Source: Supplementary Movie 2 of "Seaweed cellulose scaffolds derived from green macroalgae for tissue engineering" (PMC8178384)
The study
The authors strip the cells from two green seaweeds, Ulva sp. (porous) and Cladophora sp. (fibrous), seed the remaining cellulose with mouse fibroblasts, and compare how the cells behave on each scaffold.

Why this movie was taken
It is part of the live imaging of cells on the Ulva scaffold, 32 days after seeding. NIH3T3 fibroblasts stably express GFP-actin (green, reports actin in living cells). Confocal time-lapse, 20x objective. This version shows only the cell channel; the scaffold, recorded by reflected light and shown in the companion Movie 1, is not displayed. Single panel with a faint grid, a 50 µm scale bar at lower left, and a time clock with colour bar at lower right. The printed clock runs from 0:00:00 to about 0:01:19 over 80 frames, about one second per frame; this may be a software default, and the paper does not state the true interval.

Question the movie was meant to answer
What do the fibroblasts on the porous Ulva scaffold do over time, in shape, position and contacts, after a month in culture?

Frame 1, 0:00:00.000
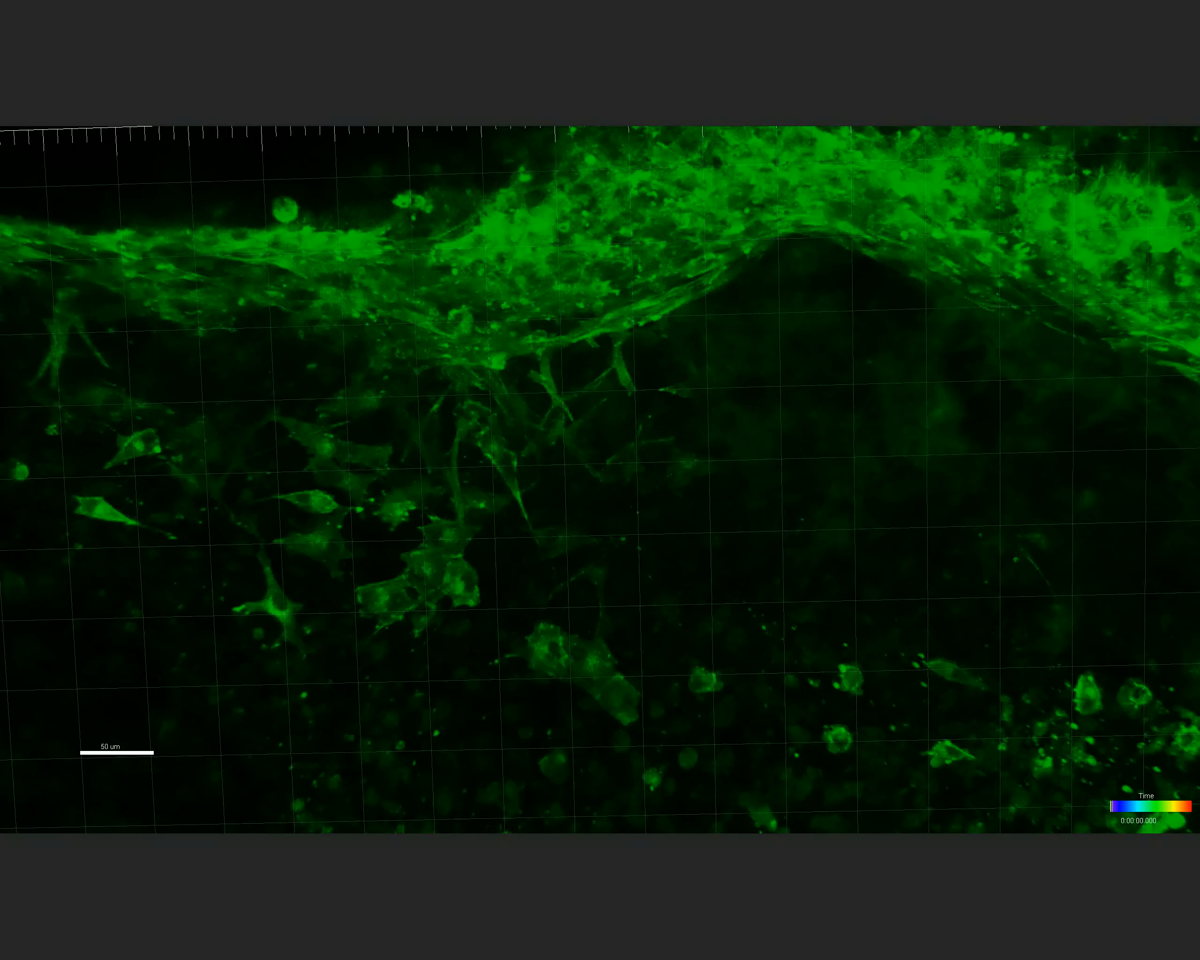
After a month on decellularised Ulva, the fibroblasts have built a crowded, tissue-like band, while individual cells occupy the sparser ground beside it. NIH3T3 cells move by polymerising actin into protrusions at the front, gripping the substrate through integrins, and pulling the rear forward with actomyosin. Bare cellulose offers integrins no natural ligand, so these cells probably hold on through adsorbed serum proteins and matrix they secreted themselves. GFP-actin reports where actin is concentrated, and the movie asks whether cells this long in culture still change shape, move and remake contacts.

In the band, cells overlap so closely that most outlines merge, and long actin-rich strands run parallel to its smooth, curved margin. Such alignment is typical of fibroblasts under shared tension, although a scaffold edge, not displayed here, could also guide it. Slender cells project from the margin into the sparse zone, where others are spindle-shaped with long tails, branched, or spread in small contacting groups; these shapes imply adhesion and polarity. Farther from the band, several cells are compact or rounded among small actin-positive fragments: they may be poorly attached, dividing or dying. A single frame cannot show whether the projecting cells are leaving the band, joining it or simply anchored there.

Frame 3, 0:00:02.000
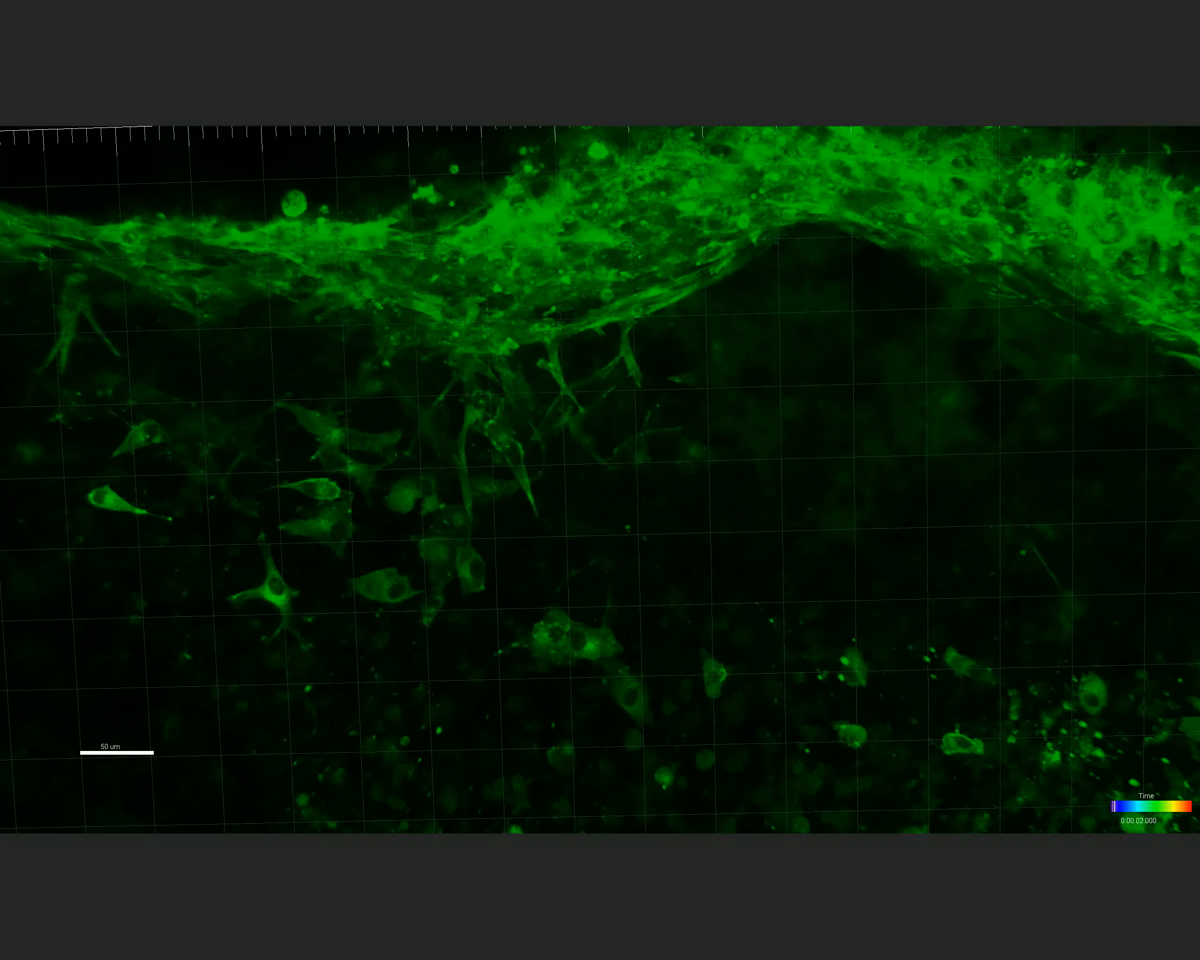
The spread group below the band still holds together at the intermediate time point, then resolves into separate cells with a gap between them, most likely because the optical section is moving through the group rather than because its contacts are being released. Its left-hand cell trades a broad, ragged edge for a smoother spindle with a clear nuclear shadow, and nuclear shadows sharpen in several cells at once, as expected if the section leaves thin lamellae for thicker cell bodies. The scaffold recorded alongside, in the companion movie, changes texture just as quickly, which supports a change of depth. Actomyosin contraction and withdrawal of lamellae could add to the split, but cannot be separated from it here.

The band, its projecting cells and the branched cell all shift together by roughly 10 µm, which points to scaffold or stage drift rather than migration. The projecting cells stay attached. Remodelling on this scale within two seconds is implausible for fibroblasts, so the true interval is probably minutes or longer.

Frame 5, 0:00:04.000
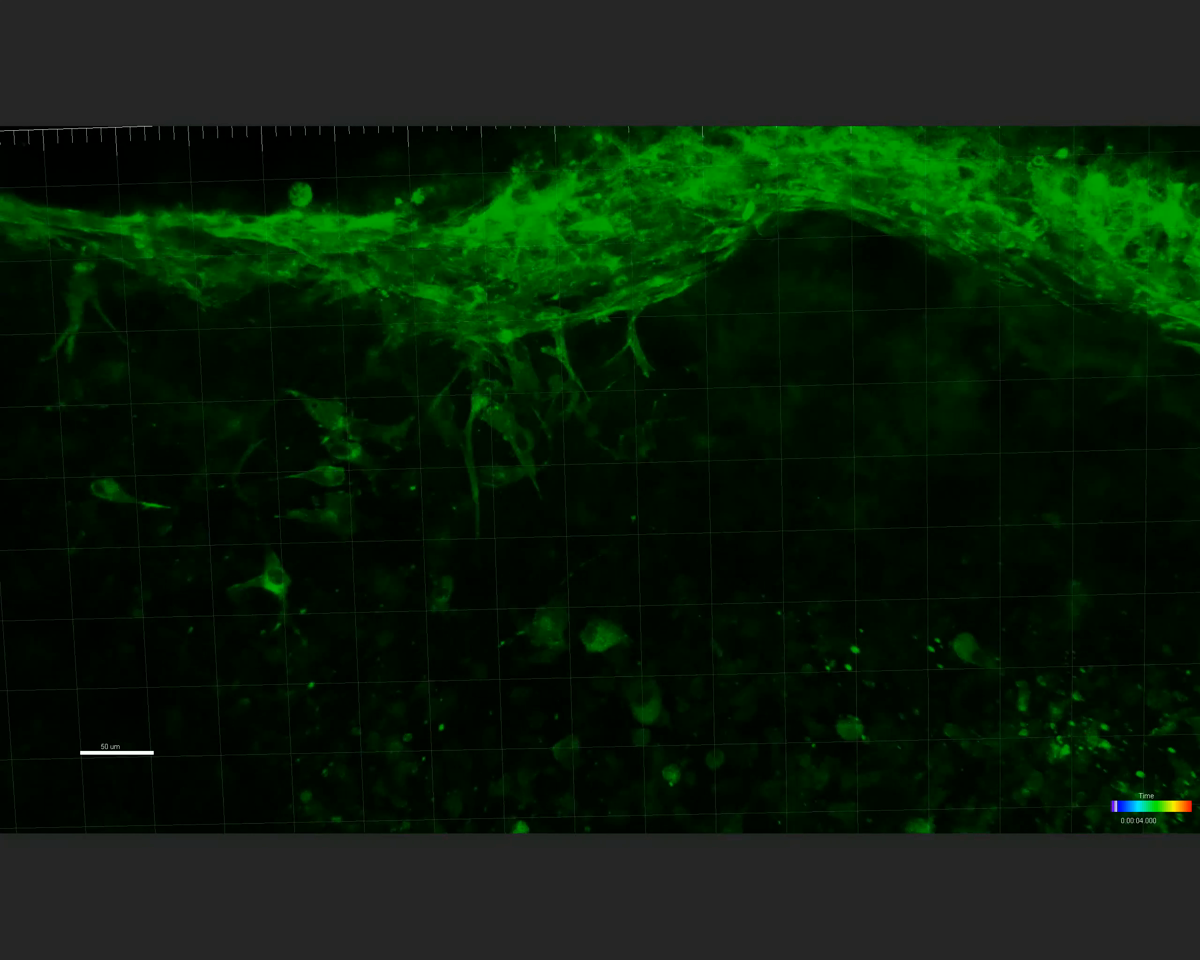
The sparse-zone fibroblasts probably lie at different depths in the porous scaffold, and several now leave the optical section. Of the two cells that seemed to separate earlier, one blurs, dims and disappears and the other leaves only a small irregular remnant; a polarised cell nearer the band and some compact cells farther away fade with them. Simultaneous detachment or death would be an odd coincidence, and no debris or contraction marks their loss. The scaffold texture in the companion recording is still changing quickly too, so a shift in depth remains the simplest explanation.

Against this, the band and its projecting cells persist. The longest projection reaches farther from the margin even as the band shifts the opposite way, so its tip may be extending by actin assembly, although more of an existing process could be entering focus. The branched cell keeps its body and side arm, but its band-facing arm shortens, consistent with actomyosin retraction or with that arm tilting out of the section. The tailed cell keeps its polarity.

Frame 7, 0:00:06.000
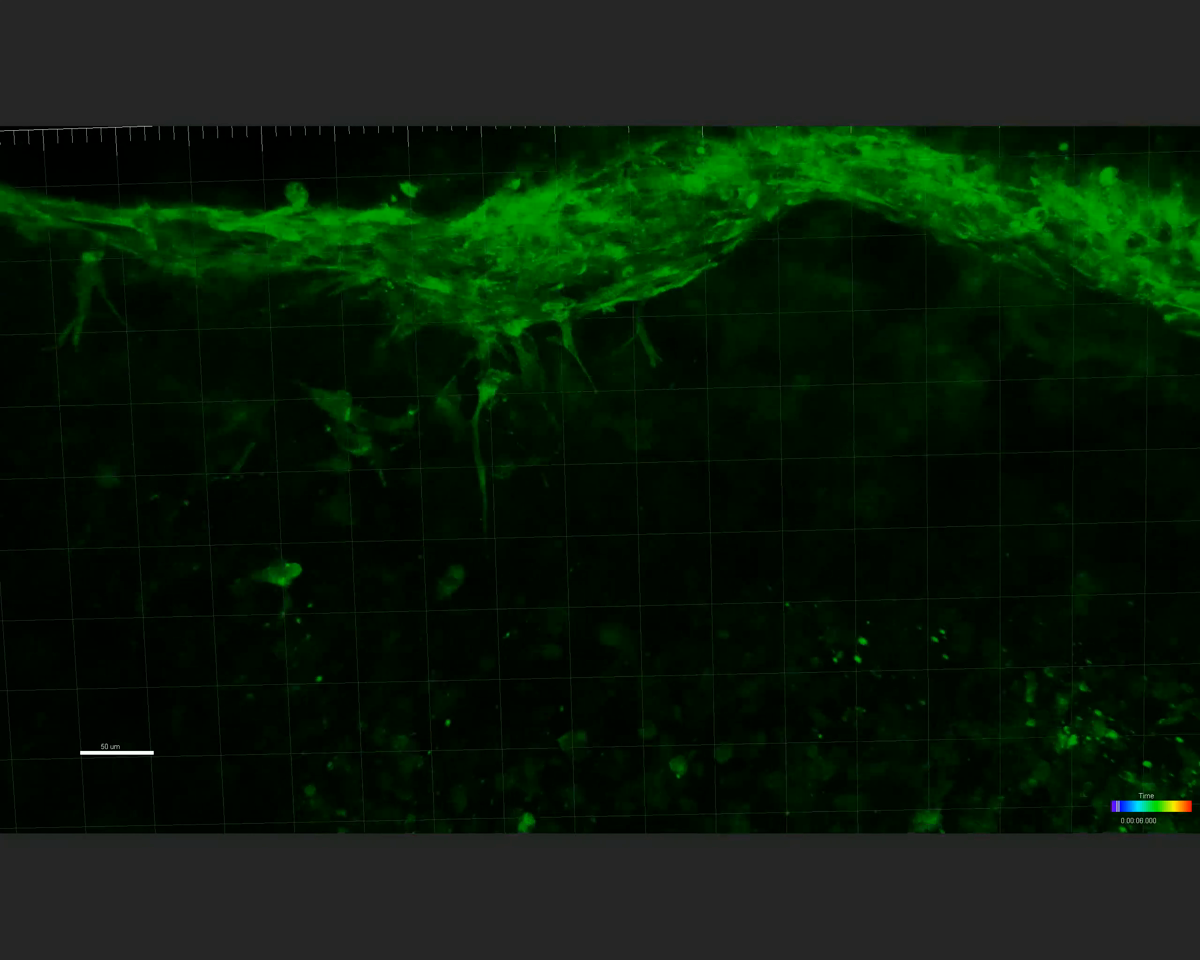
The branched fibroblast is probably contracting: its band-facing arm is gone, its side arm shortens, and its body becomes compact and actin-bright, with only the thin trailing process still clear. Actomyosin could pull in weakly anchored arms this way. Because its nuclear shadow also fades, the section may instead be grazing its cortex.

The loss of section at depth continues. The tailed cell dims to a haze before disappearing, and the lower spindle cells and several compact cells fade with it, so none can be counted as having left or died. The upper group remains, and one member now shows a fine process pointing away from the band, either newly extended or newly in view.

The longest projection keeps its length and moves only with the general drift, so my suggestion that its tip was extending gains no support. A bright rounded cell appears at the band's outer edge; rounding for division, detachment or a change of focus could each explain it.

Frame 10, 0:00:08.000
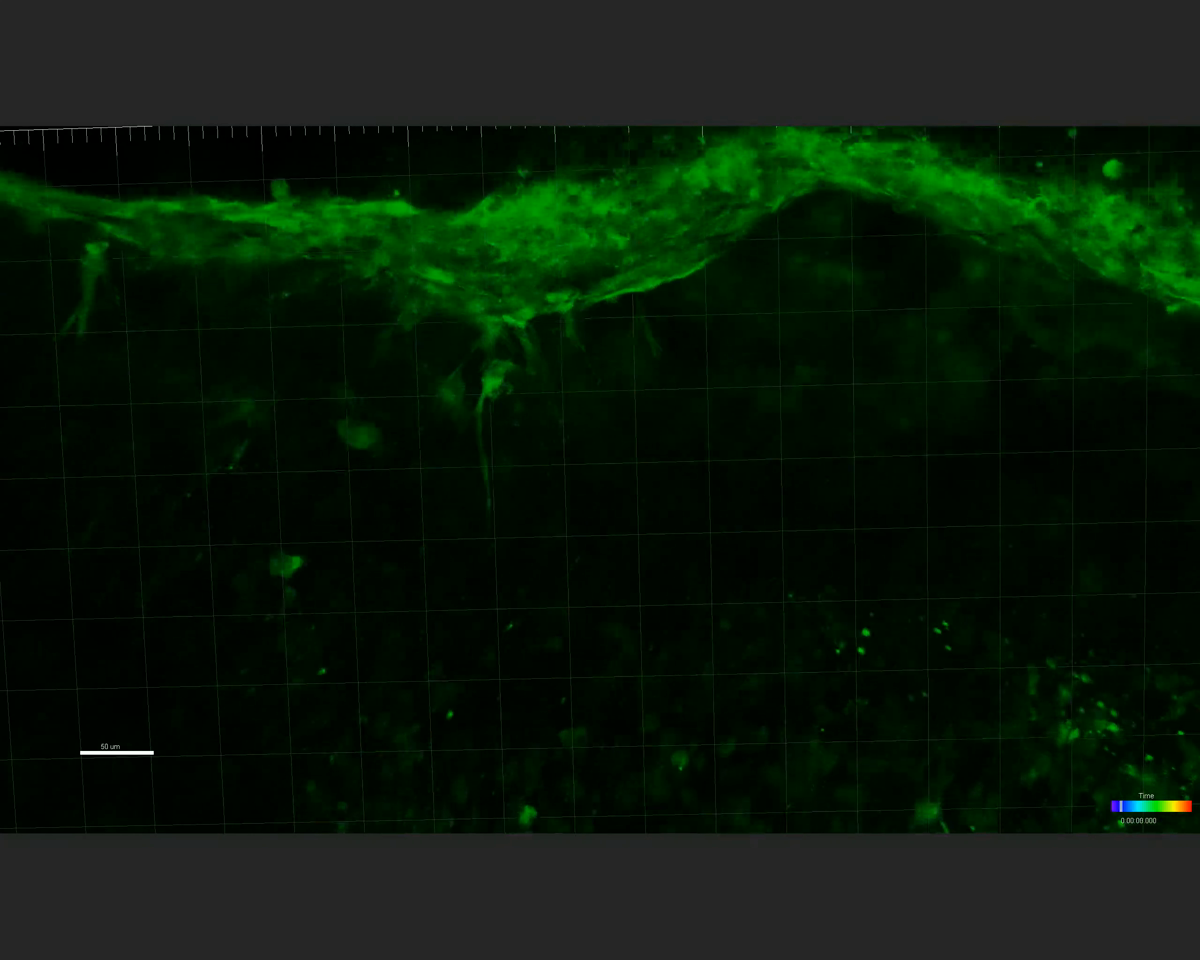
The sparse-zone fibroblasts that remain are rounding up while the shift in depth slows. The branched cell stays a compact, actin-bright body for most of the interval and shrinks to a small cap only at the end, with a faint, broken trailing process. A body that persists while its arms are gone fits actomyosin contraction of weakly anchored arms, although its final dimming could still be loss from the section. In the upper group, the side cell and fine processes fade first, then the upper cell shrinks to a bright spot, leaving one smooth, rounded body. The scaffold texture in the companion recording now changes much less between frames than at the start, so depth alone explains these changes less well than the earlier losses.

The band's fine strands soften and the dark gaps at its far end, probably nuclei or spaces between cells, fill in. Several short projections along the margin fade, but the longest one keeps its tip, so that cell stays polarised and anchored.

The bright cell at the band's outer edge now stands clear as a sphere. It shows no cleavage furrow, so mitotic rounding, poor adhesion and dying all remain possible.

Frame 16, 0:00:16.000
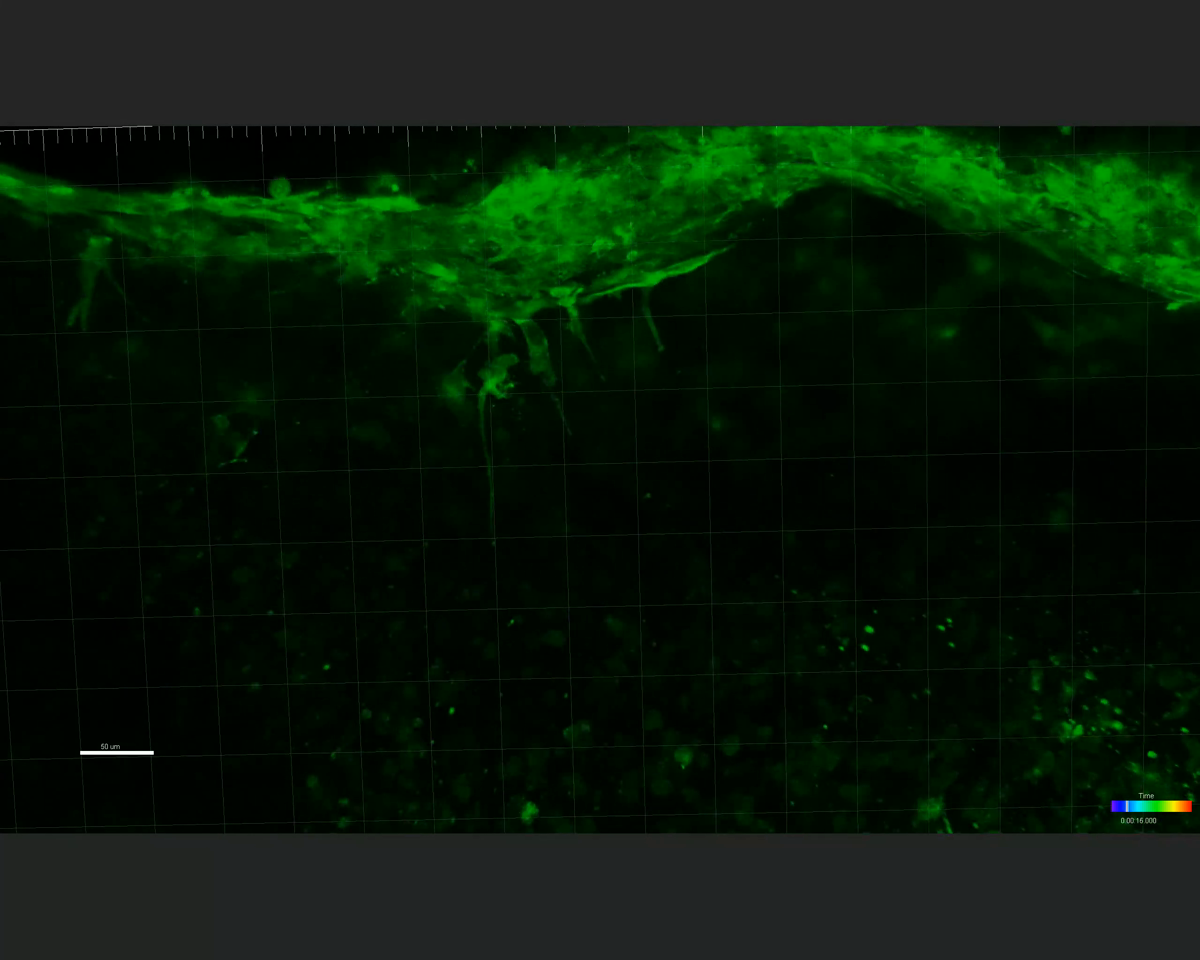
The fibroblasts at the inner margin of the band keep a row of long, slender processes reaching into the sparse zone. Beside the longest projection, several that had faded return sharp and straight in the same places, so they were probably out of the section rather than withdrawn. The longest now reaches about 20 µm farther while its cell body stays in place, and a broad neighbouring cell comes into view between it and the margin. The scaffold texture recorded alongside has almost settled, which favours actin assembly at an anchored tip, although a small remaining change of depth could add to the gain.

The branched cell's remnant and the upper group's rounded body disappear, while a small cell with fine processes becomes clearer nearby. With the scaffold nearly steady, these rounded cells may have let go or moved to another depth; no fragments mark their death. The small actin-positive fragments farther out stay sharp and almost still, as the scaffold does.

The band's outer edge broadens and resolves more cells with nuclear shadows, until the sphere can no longer be told apart from it. The sphere may have joined the band or been overlapped by it; no division is visible.

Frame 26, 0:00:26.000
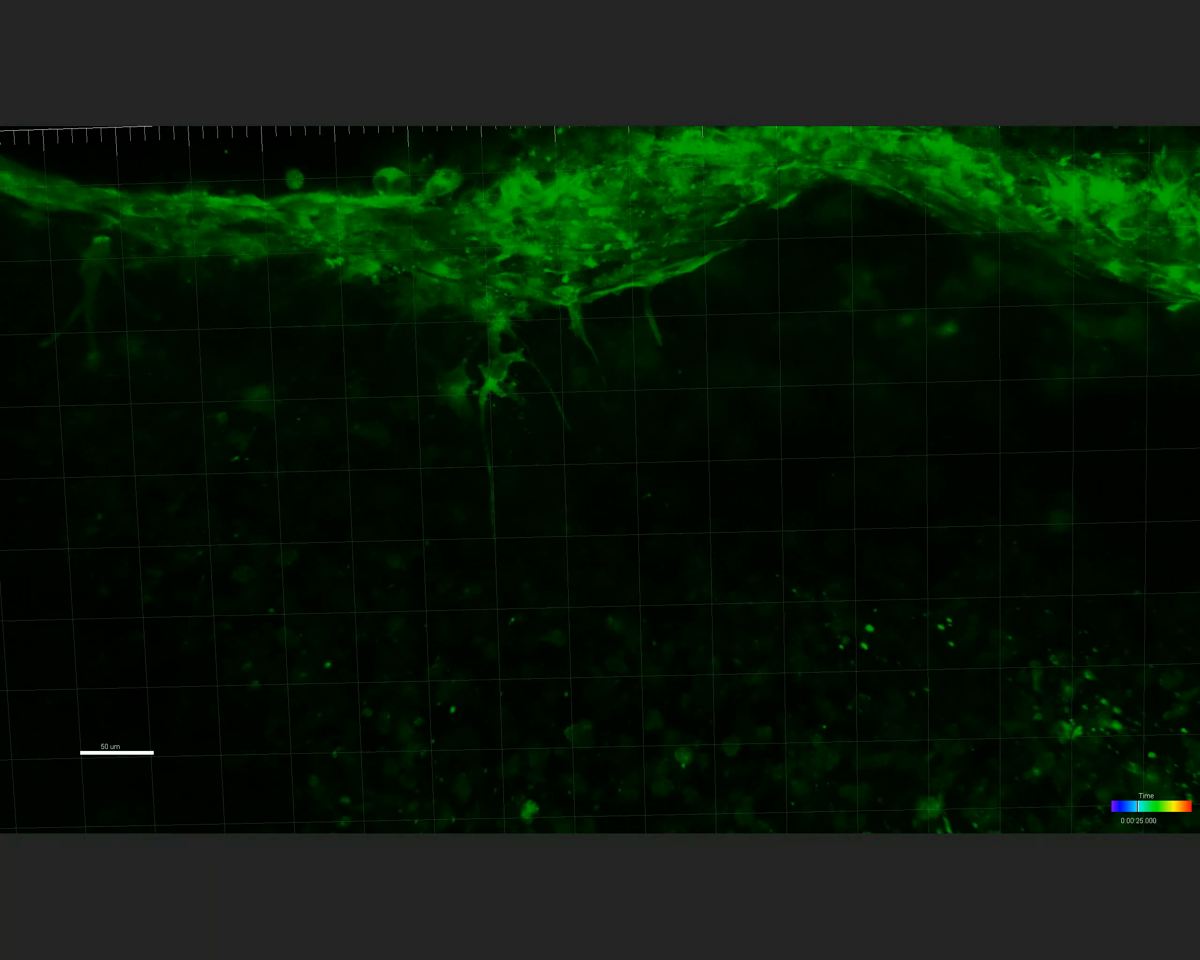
The fibroblast carrying the longest projection keeps that anchor while reshaping its body. Its rounded mass becomes star-like, with short arms around an actin-bright centre, whereas the long process dims but holds its tip position. Actin protrusion at several sites, with contraction between them, could produce this shape, so the cell is probably remodelling in place rather than advancing; the process gives no further sign of extending. Its broad neighbour thins to a fine process, probably by drawing in or sliding to another depth. At the band's far end, another projecting cell dims as its processes splay more widely.

Along the outer edge, three rounded cells now stand clear: a small sphere that has kept its place, and two larger cells that become more distinct. They could be rounding up, poorly attached or rising from the band, and none shows a cleavage furrow. The scaffold in the companion recording keeps almost exactly the same texture and position throughout, as do the distant fragments, so neither general drift nor a shift of the whole section easily explains these local changes.

